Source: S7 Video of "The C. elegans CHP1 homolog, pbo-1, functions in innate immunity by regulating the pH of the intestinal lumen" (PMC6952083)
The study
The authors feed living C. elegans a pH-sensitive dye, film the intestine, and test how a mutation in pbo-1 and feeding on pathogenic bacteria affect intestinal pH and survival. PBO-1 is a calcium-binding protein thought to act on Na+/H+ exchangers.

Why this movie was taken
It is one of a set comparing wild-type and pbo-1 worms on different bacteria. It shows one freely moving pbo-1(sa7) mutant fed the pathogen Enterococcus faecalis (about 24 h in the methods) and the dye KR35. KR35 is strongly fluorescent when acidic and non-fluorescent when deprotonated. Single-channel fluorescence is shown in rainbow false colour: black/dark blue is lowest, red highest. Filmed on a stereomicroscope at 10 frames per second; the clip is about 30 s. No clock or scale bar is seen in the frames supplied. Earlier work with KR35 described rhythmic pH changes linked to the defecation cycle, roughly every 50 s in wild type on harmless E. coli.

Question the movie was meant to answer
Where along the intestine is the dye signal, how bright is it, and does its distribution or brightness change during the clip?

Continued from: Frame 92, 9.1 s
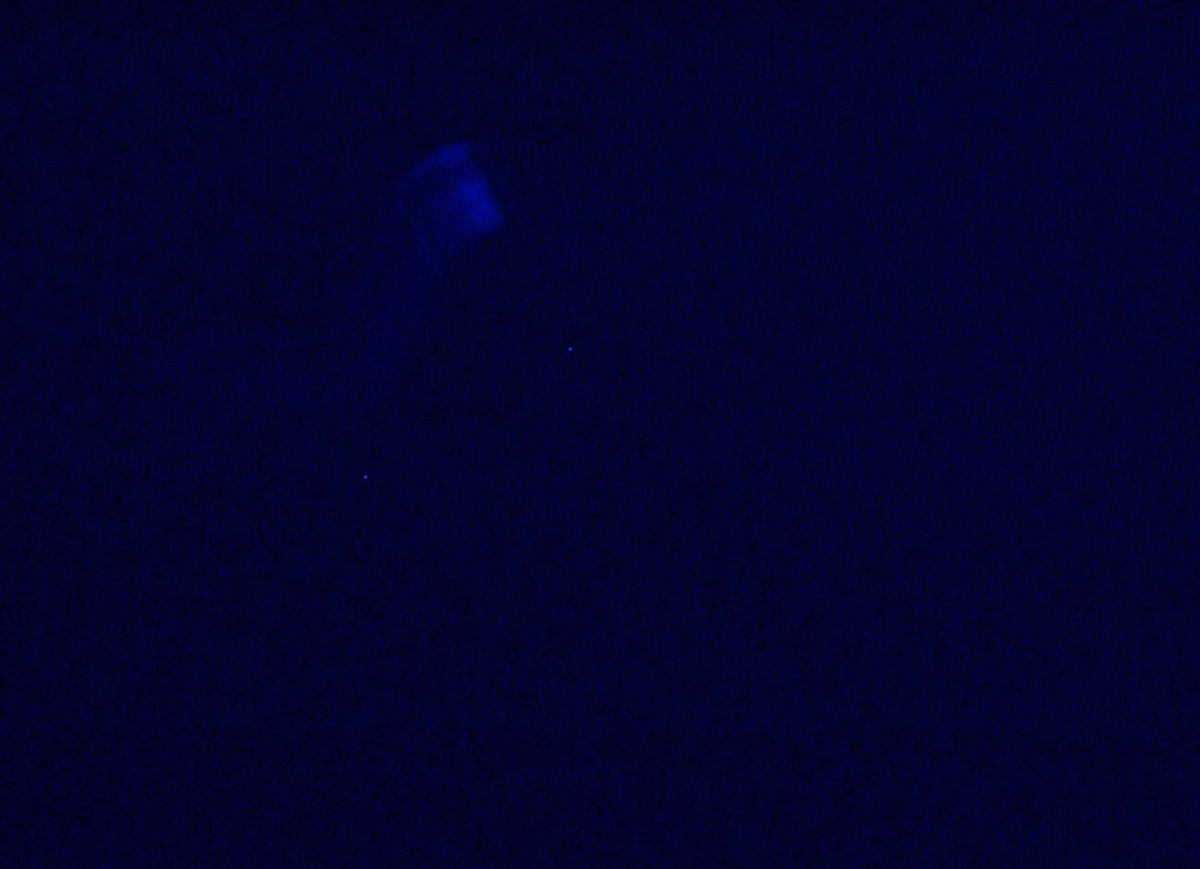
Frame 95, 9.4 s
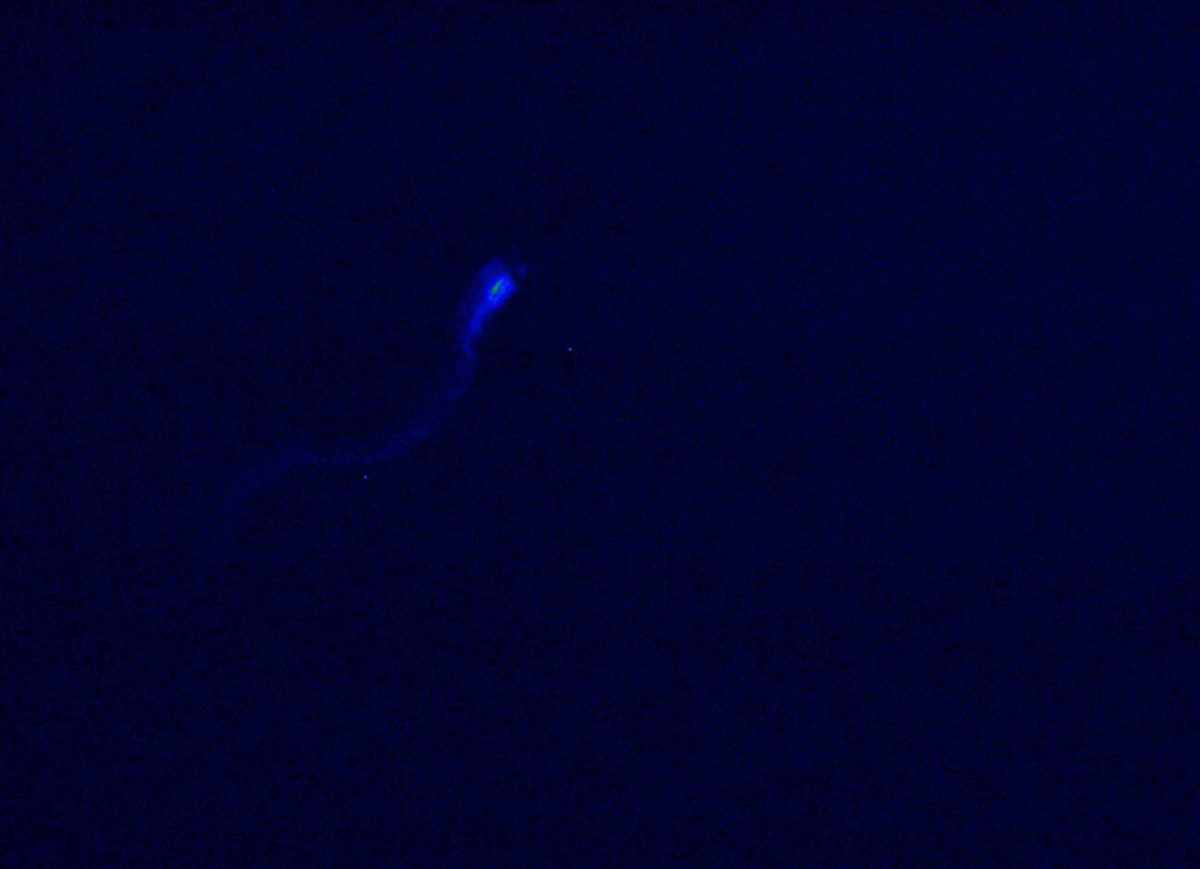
The anterior intestine has kept its acid zone, so the deep drop at 9.1 s was motion blur and not a loss of protons. One frame later, at 9.2 s, the worm is sharp again and KR35 is back at its mid-scale peak in the same short segment, with the probable pharyngeal spot distinct ahead of it. The small changes in peak up to 9.4 s match earlier flicker. The faint halo beside the segment at 9.4 s is probably another brief smear, since the worm is still shifting sideways with its S-shape preserved, as plate movement would produce.

The acid zone ends at a slight pinch in the gut, and KR35 drops steeply there. Just behind it, the dim tract looks nearly as wide as the bright segment. This weakens the earlier idea that a narrow lumen explains the faint signal: the contents there are probably less acidic or hold less dye, though blur or weak gut-cell autofluorescence could widen the tract. No protonated dye visibly crosses the pinch.

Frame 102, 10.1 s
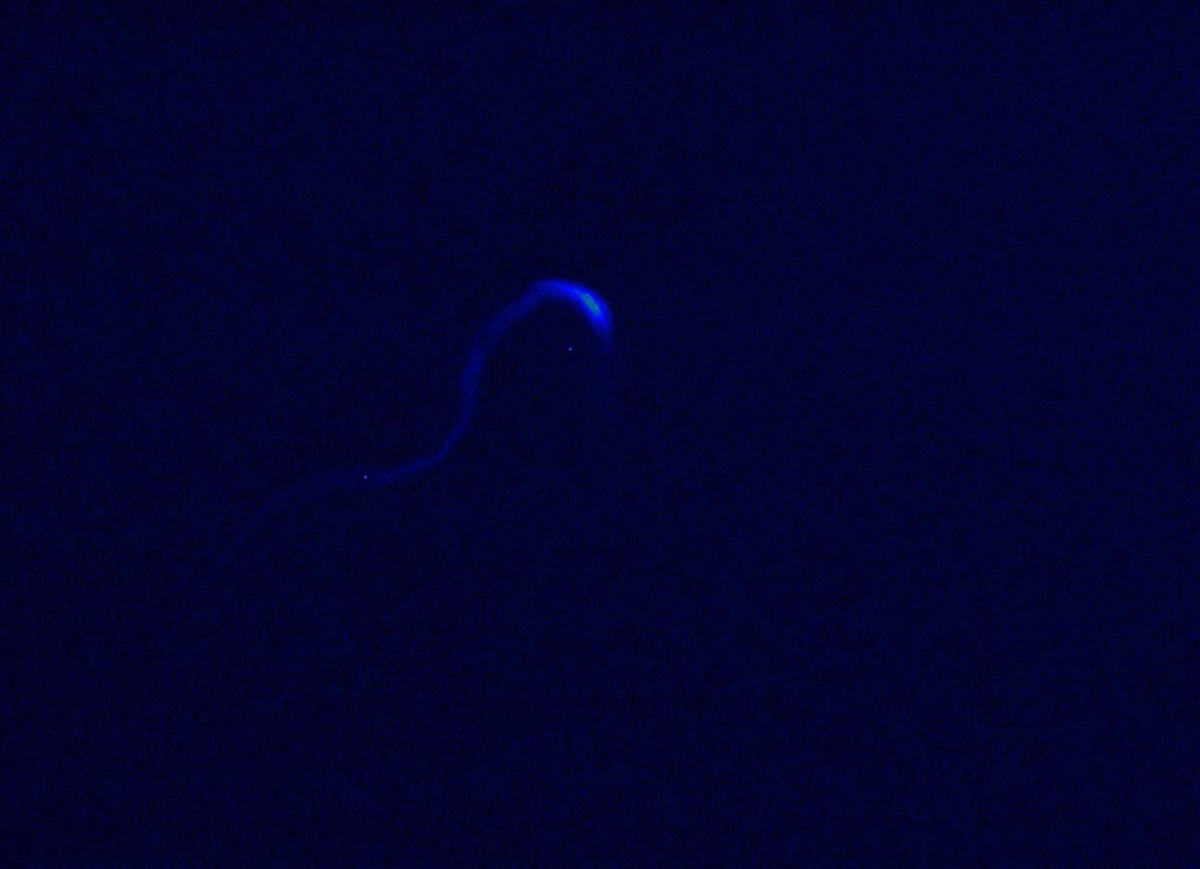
The mutant resumes forward crawling once the whole-worm displacement ends at about 9.6 s. Its anterior gut then curls steadily to one side, forming a deep hook by 10.1 s, while the body behind slides through a nearly fixed bend. Neck muscle on the inside of the curve is probably contracting strongly. A faint arc already ahead of the gut at 9.8 s marks a path that the gut then follows, so it is probably the head leading the turn. A deep steering bend or the start of an omega turn could both look like this.

The anterior acid zone rides through the bend. KR35 dips in the doubled image at 9.5 s and is back at 9.6 s, as blur predicts, and the slightly lower peak during the swing is within earlier flicker. The gut just behind stays broad but dim, even in sharp images, which supports less acidic or dye-poor contents there. The pinch becomes hard to see on the curve, but the bright zone does not visibly extend tailward.

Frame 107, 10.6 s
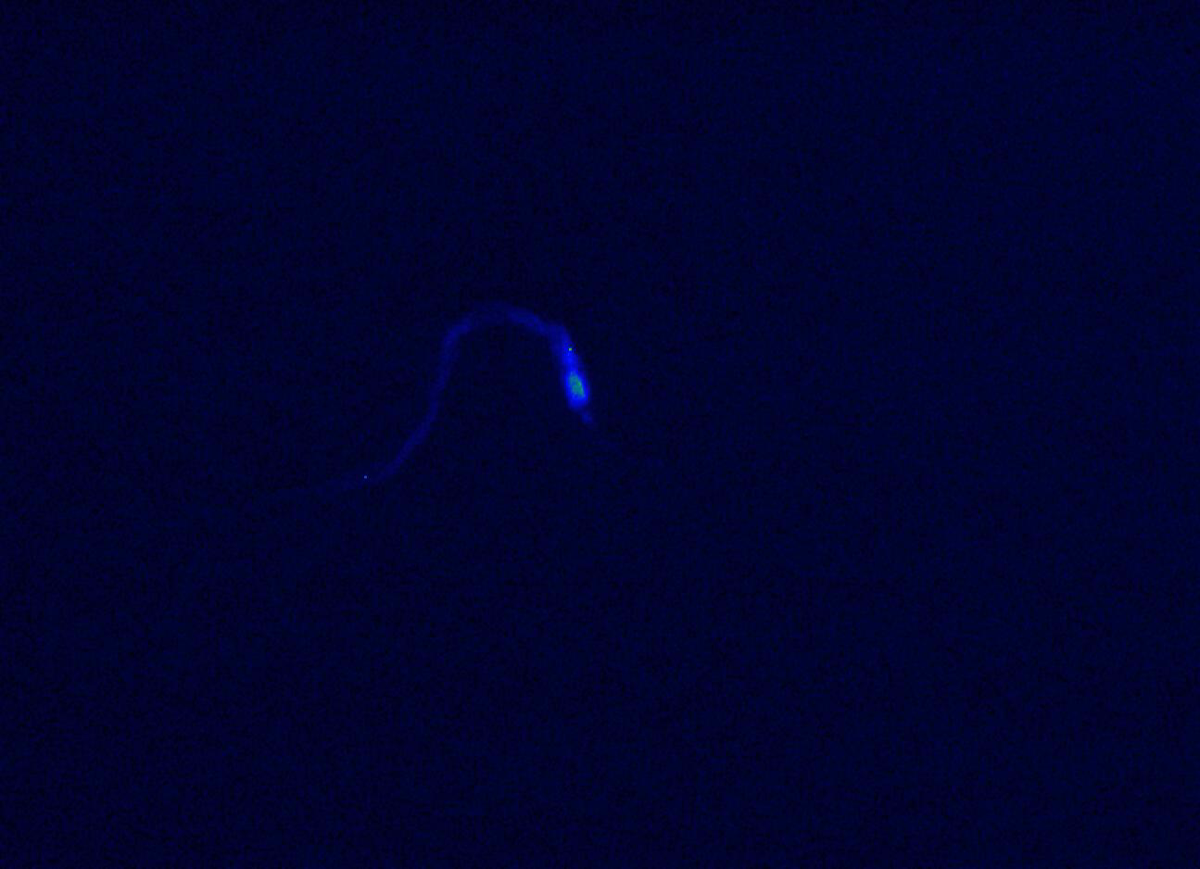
The mutant opens its hook instead of closing it into a coil, which favours a deep steering bend over an omega turn. The anterior gut straightens by 10.4 s, while the sharpest curve passes from the acid zone to the gut just behind it. At 10.6 s, a faint trace ahead angles toward the opposite side, so the head has probably begun the counter-bend. The inner-side neck muscle is probably relaxing as the opposite side contracts. The shift at 10.5 to 10.6 s, with a doubled image, is probably another brief plate movement.

KR35 dips only in that doubled image and recovers by 10.6 s. The straightened acid zone is graded: it peaks at its front, just behind the probable pharyngeal spot, weakens toward its rear, then drops abruptly at the curve. The boundary therefore persists as the bend passes it, with no visible tailward spread of acid, although the bend itself may be sharpening the step.

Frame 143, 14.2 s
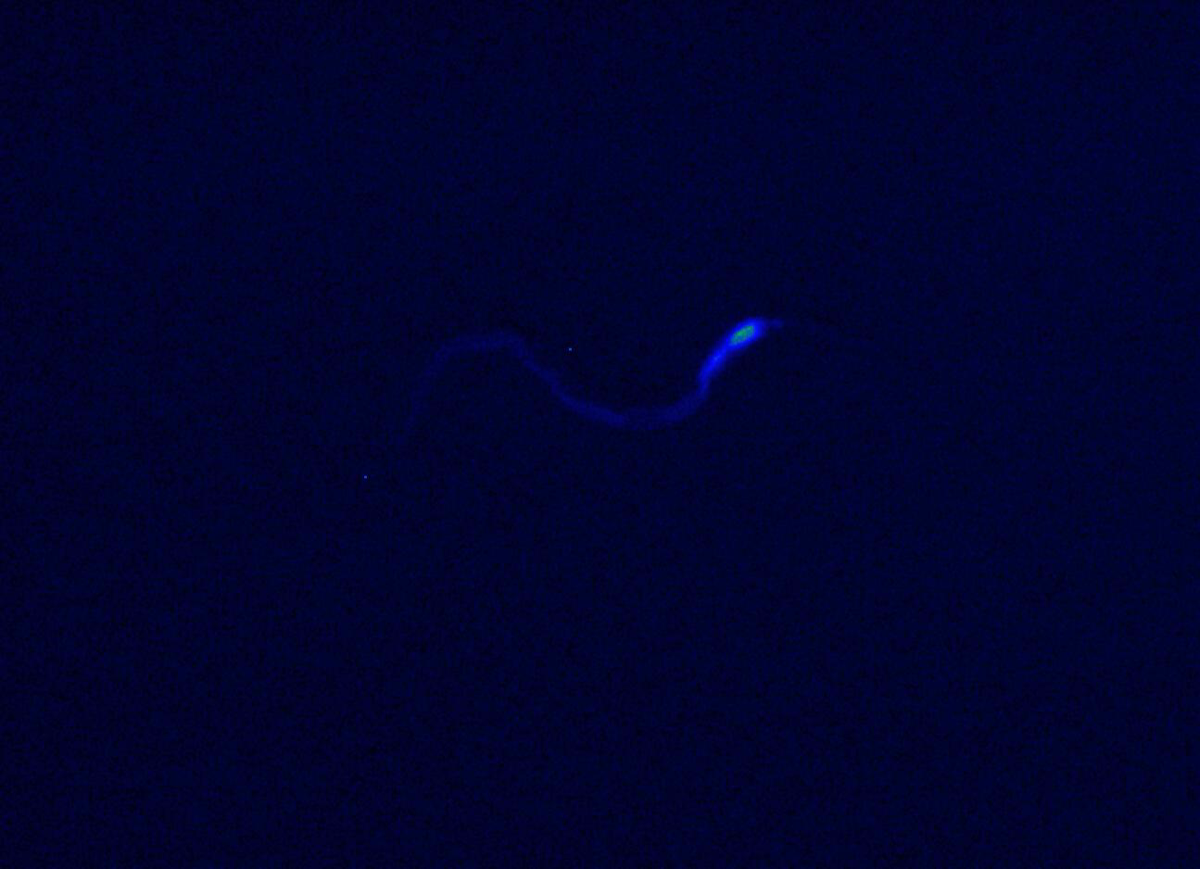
The mutant crawls forward to about 11.8 s, makes a short reversal, then advances again. From 11.9 to 12.8 s its anterior gut backs up by about a sixth of its visible gut length and loses the fresh counter-bend. The crest behind keeps its position while the body slides through it, so plate movement does not explain this. Backward motor neurons probably took over briefly from the forward ones. Forward crawling resumes by 12.9 s with almost no pause, the counter-bend re-forms by 13.6 s, and it passes behind the acid zone by 14.2 s.

The acid zone keeps its length and mid-scale KR35 peak through both directions of crawling. From 12.6 to 13.0 s, with the gut straighter, KR35 fades more gradually tailward, and the step sharpens again on the curve. Bending may therefore contribute to the abrupt edge, although at 12.4 s the edge is still fairly abrupt in nearly straight gut. No acid wave has appeared in over a quarter of a normal cycle, which favours a lasting zone without proving it.

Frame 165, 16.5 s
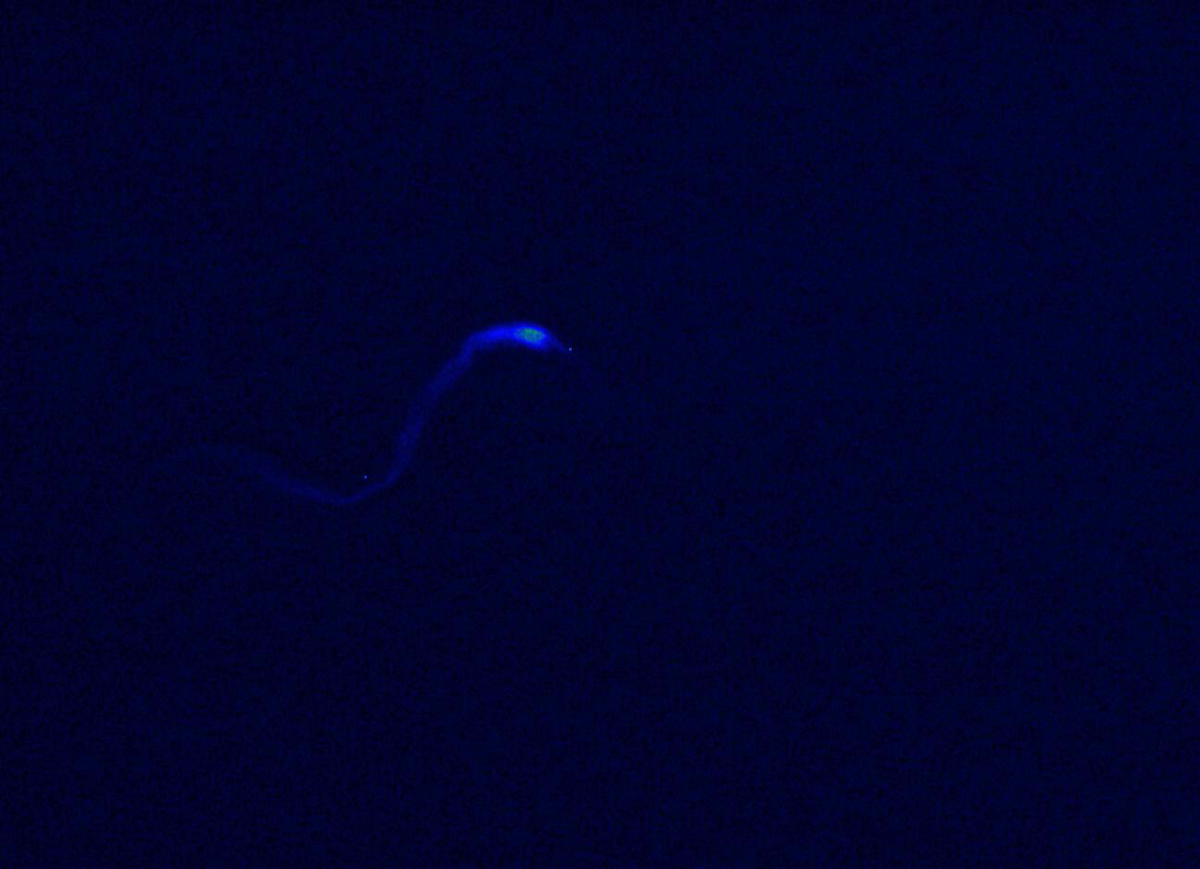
The mutant now reverses along its own track. It almost pauses from 14.6 to 14.9 s, then by 16.5 s the anterior gut has backed through the trough and up onto the crest that the mid-gut occupied before. The bends stay nearly fixed on the substrate while they pass headward along the body, and a new bend appears at the tail end. Plate movement would preserve posture, so this is true backward crawling. In other work, backward command interneurons and A-type motor neurons drive this by starting contraction waves at the tail.

The acid zone retreats with its tissue: KR35 keeps its length and roughly mid-scale peak, with slight dimming within earlier flicker. The pinch and sharp rear edge remain at 14.6 to 14.9 s although the curve has relaxed, then soften during the fast reversal. Blur along the gut may therefore explain part of the softening I attributed to straightening. No protonated dye visibly moves tailward, and no acid wave has appeared in about a third of a normal cycle.

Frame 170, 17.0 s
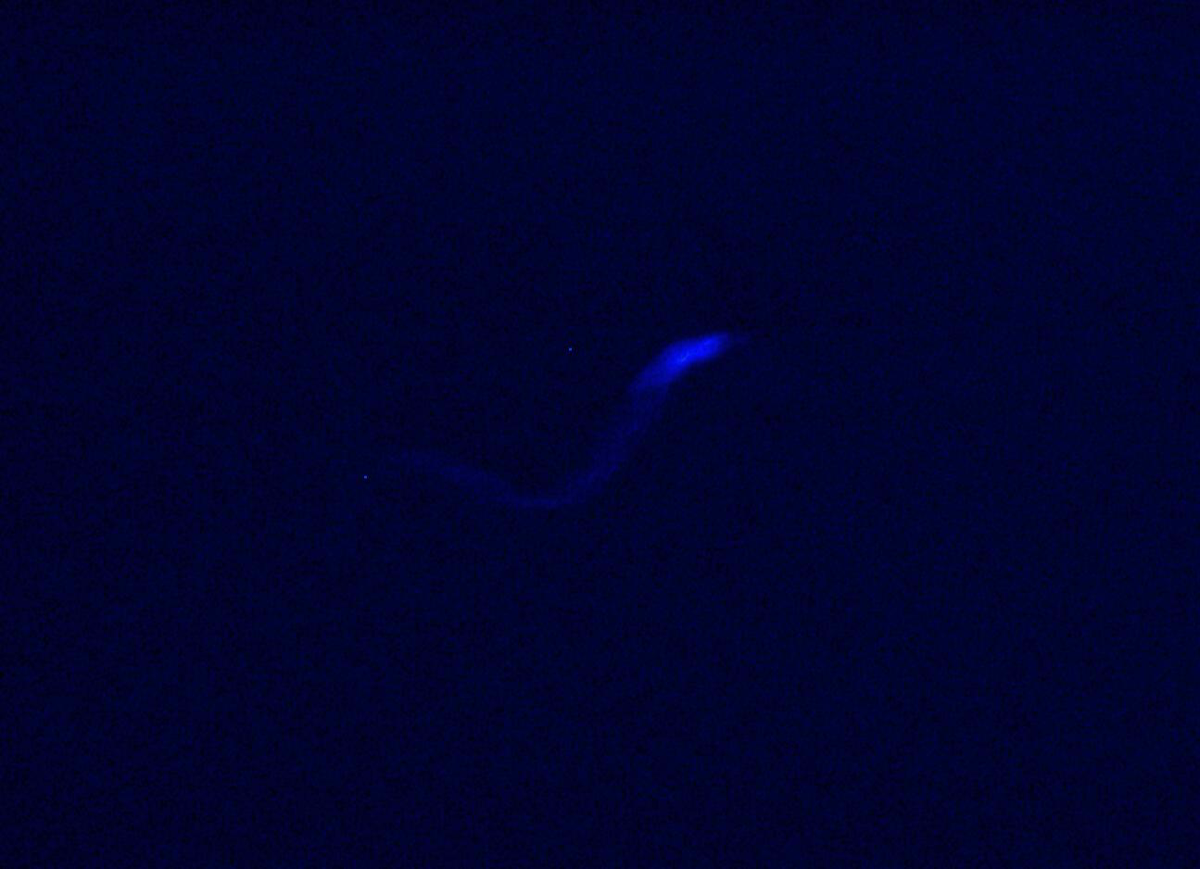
The mutant keeps reversing until 16.8 s. Its anterior gut backs over the crest and down the far side while the trough behind stays almost fixed, and the bend at the tail end deepens. Contraction waves are therefore probably still starting at the tail and running headward. A faint arc trails over the crest ahead of the gut, as the head would when drawn back along the track. From 16.9 s a doubled image and a large jump with posture preserved show displacement of the whole worm, probably by the plate.

KR35 holds its mid-scale peak to 16.8 s. The pinch and rear edge are sharp at 16.7 to 16.8 s in a fairly straight stretch of gut, so bending is not needed to make that boundary and is a weaker explanation than I proposed. The lower peak at 17.0 s comes with a still-smeared image, so it does not establish a loss of acidity. The speck touching the gut tip at 16.5 s never moves with the worm, so it is not dye.

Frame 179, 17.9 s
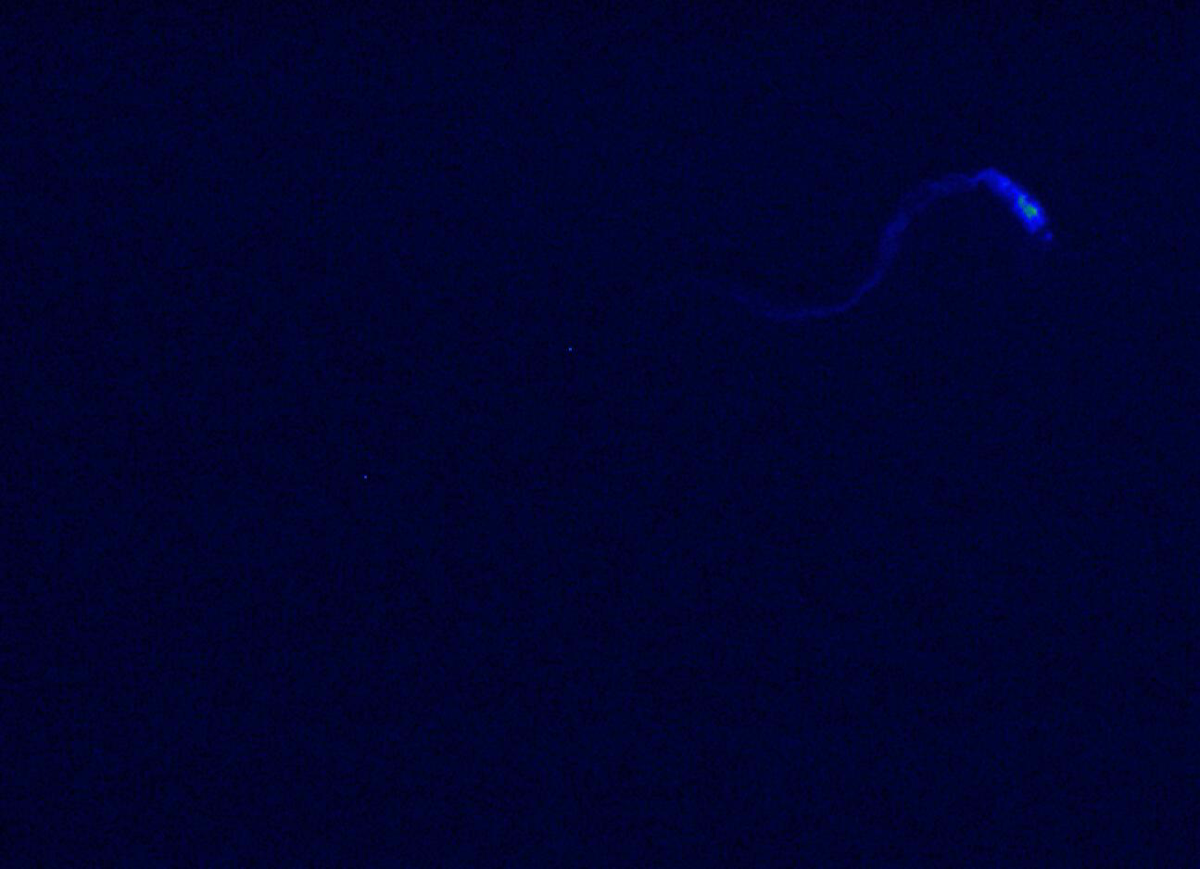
The mutant has ended its reversal and crawls forward again by 17.1 to 17.7 s, so forward motor neurons have probably retaken control from the backward ones. Its anterior gut climbs over the crest and down the far side, while the trough behind stays almost fixed. At 17.3 s the faint trace of the head curls inward ahead of the gut, but by 17.7 s it points outward. Neck muscle has therefore probably begun the counter-bend, and the reversal led into ordinary crawling without an omega turn. The large shift by 17.9 s preserves posture, so it is probably plate movement.

KR35 is back at its mid-scale peak at 17.1 s, confirming that the drop at 17.0 s was blur. The peak still lies at the front of the acid zone, behind the probable pharyngeal spot, which is distinct again from 17.6 s. A slightly brighter patch in the dim mid-gut keeps its place along the body, so it is not a travelling acid pulse.

